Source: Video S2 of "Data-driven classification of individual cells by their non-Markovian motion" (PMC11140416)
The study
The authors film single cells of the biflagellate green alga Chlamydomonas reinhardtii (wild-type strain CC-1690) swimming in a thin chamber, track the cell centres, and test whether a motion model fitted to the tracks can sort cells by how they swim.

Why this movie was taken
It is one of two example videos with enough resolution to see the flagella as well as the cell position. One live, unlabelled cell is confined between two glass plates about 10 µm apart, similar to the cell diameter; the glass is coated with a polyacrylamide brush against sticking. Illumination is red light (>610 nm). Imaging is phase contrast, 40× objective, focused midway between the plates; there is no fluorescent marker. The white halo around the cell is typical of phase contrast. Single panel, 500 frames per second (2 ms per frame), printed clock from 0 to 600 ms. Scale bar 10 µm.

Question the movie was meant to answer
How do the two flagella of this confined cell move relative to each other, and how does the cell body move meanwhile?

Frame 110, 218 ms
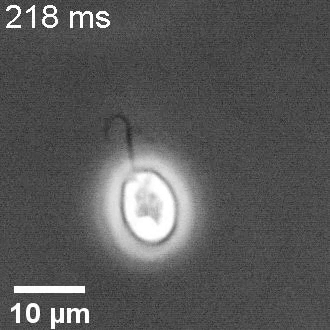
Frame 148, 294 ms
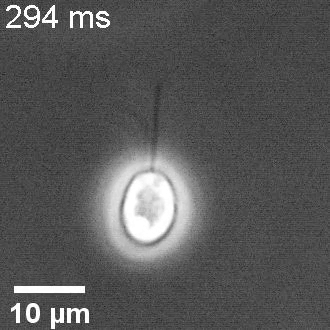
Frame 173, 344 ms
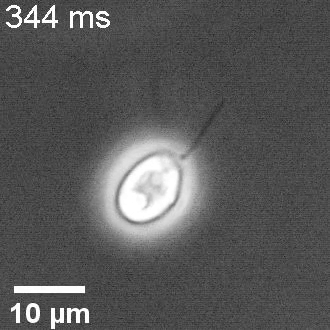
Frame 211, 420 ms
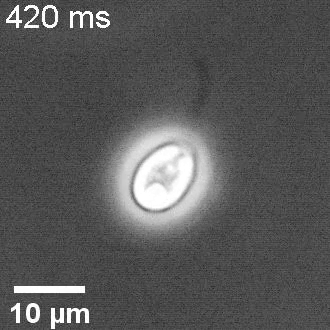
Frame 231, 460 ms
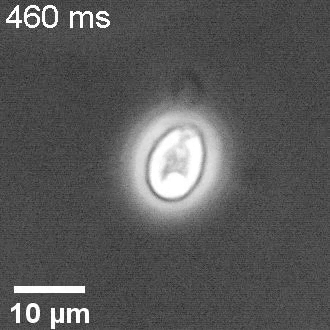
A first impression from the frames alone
Stroke interval of the sharper flagellum becomes roughly twice the usual beat period. Frames and timings in the notes: after a regular 25-27 ms cycle, the sharper flagellum next sweeps at about 302-312 and 346-356 ms, some 44 ms apart, with a nearly straight hold before each sweep. It is held again at 366-386 ms. The faint partner sweeps near 296-310, 328-344 and 374-382 ms, so it is slow too. Beats of 20-22 ms return by 420 ms. Inference: this may be a transient slow mode of about 23 Hz shared by both flagella, or skipped strokes, rather than a set of unrelated pauses. A phase slip as usually described is different, because there one flagellum runs faster for a few beats while the other continues. Flagellar identity is lost at about 390-400 ms, so only one clean interval is measured.

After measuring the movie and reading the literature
Swimming alga pauses, then strokes slowly before recovering
In one squeezed Chlamydomonas cell the body once came nearly to rest for about 30 ms, both flagella then beat slowly for about 100 ms, and normal rhythm returned; this single event cannot show whether the slow rhythm is a fixed double period.

This wobbler cell beats its flagella out of step, swinging its body with each stroke. The first reader saw two strokes of the sharper flagellum 44 ms apart and proposed a shared slow mode at twice the usual period, or skipped strokes.

What does not hold up comes first. One event in one cell cannot show whether intervals prefer one and two periods. My own first reading, a recovery that shortens stroke by stroke, also weakened: by eye the sharp flagellum gives 52, 41 and 32 ms, but a template check reproduces only the first two, and body yaw runs 30, 16, 28 ms after them.

The long intervals themselves are real. In the cell's own frame the sharp flagellum beats every 20-29 ms until 266 ms, apart from one 37 ms interval. Then come 52-54 and 40-48 ms in 3 of 3 template versions. That template misses or shifts one earlier loop, so it is not a complete counter. The partner is slow as well, near 34 and 37 ms after the hold. The body's velocity repeats every 24 ms before, 36 ms during 300-400 ms and 20 ms afterwards; yaw repeats at 24, 44 and 22 ms. No frames repeat. The synchronous cell, 1 of 1 other movies, has only 14-24 ms intervals, even in its phase slip.

Only the first of the three holds is a near-standstill (12 against 58 um/s), and even then the faint flagellum begins drifting at about 284 ms. The sharp shaft stays long and visible, so a hidden full stroke is unlikely there. The stroke near 388 ms is foreshortened and uncertain. At about 340-410 ms the cell rolls or tilts, judged from its interior pattern, which explains the lost flagellar identity but comes after the first hold.

So slowing of both flagella is seen. A fixed double period is not shown: partner and body velocity sit near 34-37 ms, while the sharp flagellum and yaw favour 40-54 ms. The supplement adds a point for the slow mode: Fig S3b has an unidentified wobbler with velocity-correlation peaks near 47 and 95 ms.

The source paper calls this movie asynchronous and irregular and plots averages only. PMC8758135, opened in part, already describes irregular paddling, an out-of-focus flagellum, rolling and gait switches, and proposes a calcium-linked wall response. The cause here is untested. What is left as new is the timing of one hesitation in one cell. Longer wobbler recordings would decide.

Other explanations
1. A true slow mode near 23 Hz, or near twice the period. For: sharp intervals 52-54 and 40-48 ms; yaw repeat 44 ms; Fig S3b of the source supplement shows another wobbler record with velocity-correlation peaks near 47 and 95 ms, then about every 23-24 ms (my reading), so a roughly doubled period may occur in this paper's wobblers. The cell shown there is not identified. Against: partner 34 and 37 ms, body-velocity repeat 36 ms, an earlier 36-37 ms interval. Probability 0.25.

2. Skipped strokes. For: 52-54 is about two 25 ms periods. Against: 34-41 ms intervals are not whole multiples, and a slow cycle with a visible hold fills both long gaps. Equal stroke counts in the two flagella were read by eye and depend on the uncertain 388 and 400 ms strokes. Probability 0.1.

3. Full strokes hidden in depth. Against: the shaft is long and visible in the first two holds and the body is nearly still in the first. For: a single focal plane; the stroke near 388 ms is foreshortened; roll at about 340-410 ms. Probability 0.05 for the first hold, 0.1 for the second; open for 380-400 ms.

4. Flagella tangling, or one touching glass, as trigger. For: they overlap at 244-262 ms just before the hold. Against: overlap at 216-222 ms without a hold. Probability 0.3; compatible with the main reading.

5. Dropped or repeated frames: excluded for repeats.

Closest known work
PMC8758135 (opened by passages) is nearest. Same strain, 10 um chamber, 500 fps: irregular paddling with flagella winding around each other, beat plane out of the image, one flagellum out of focus, switches from paddling to asynchronous beating, rolling and yawing wobblers. Left as new: the timing of one hold and two to three slow strokes, in one cell.

PMC7616081 (opened by passages): variable, correlated interbeat intervals and recovery after a flow pulse in pipette-held cells. Differs: held, synchronous, no joint hold in the passages read.

PMC9683786 (opened by passages): run/stop/tumble states; a stop is low speed with minimal ciliary movement. Differs: not resolved by beat in the passages read.

PMC3973360 (opened by passages): slips and drifts, loss of synchrony rather than joint slowing.

PMC7616080 (abstract; a check returned only captions and references): ptx1 antiphase state has higher frequency.

PMC11098555: abstract only, not opened.

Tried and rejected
Stroke-by-stroke graded recovery as the main claim: withdrawn after a check did not reproduce the third interval. Threshold body angle jumps; replaced by a ring-fitted ellipse (13 frames interpolated). Ring fit fails on the synchro, so a smoothed threshold track was used there. Line detector misses wobbler strokes. Loop templates miss or shift the 189 ms loop in 3 of 3 versions (absent in two, 198 ms in the third), so they are not a complete counter; this gives false 54 ms gaps at 158-212 ms in two versions. First shaft trace crashed, redone in a check with a 9.3 um ceiling.

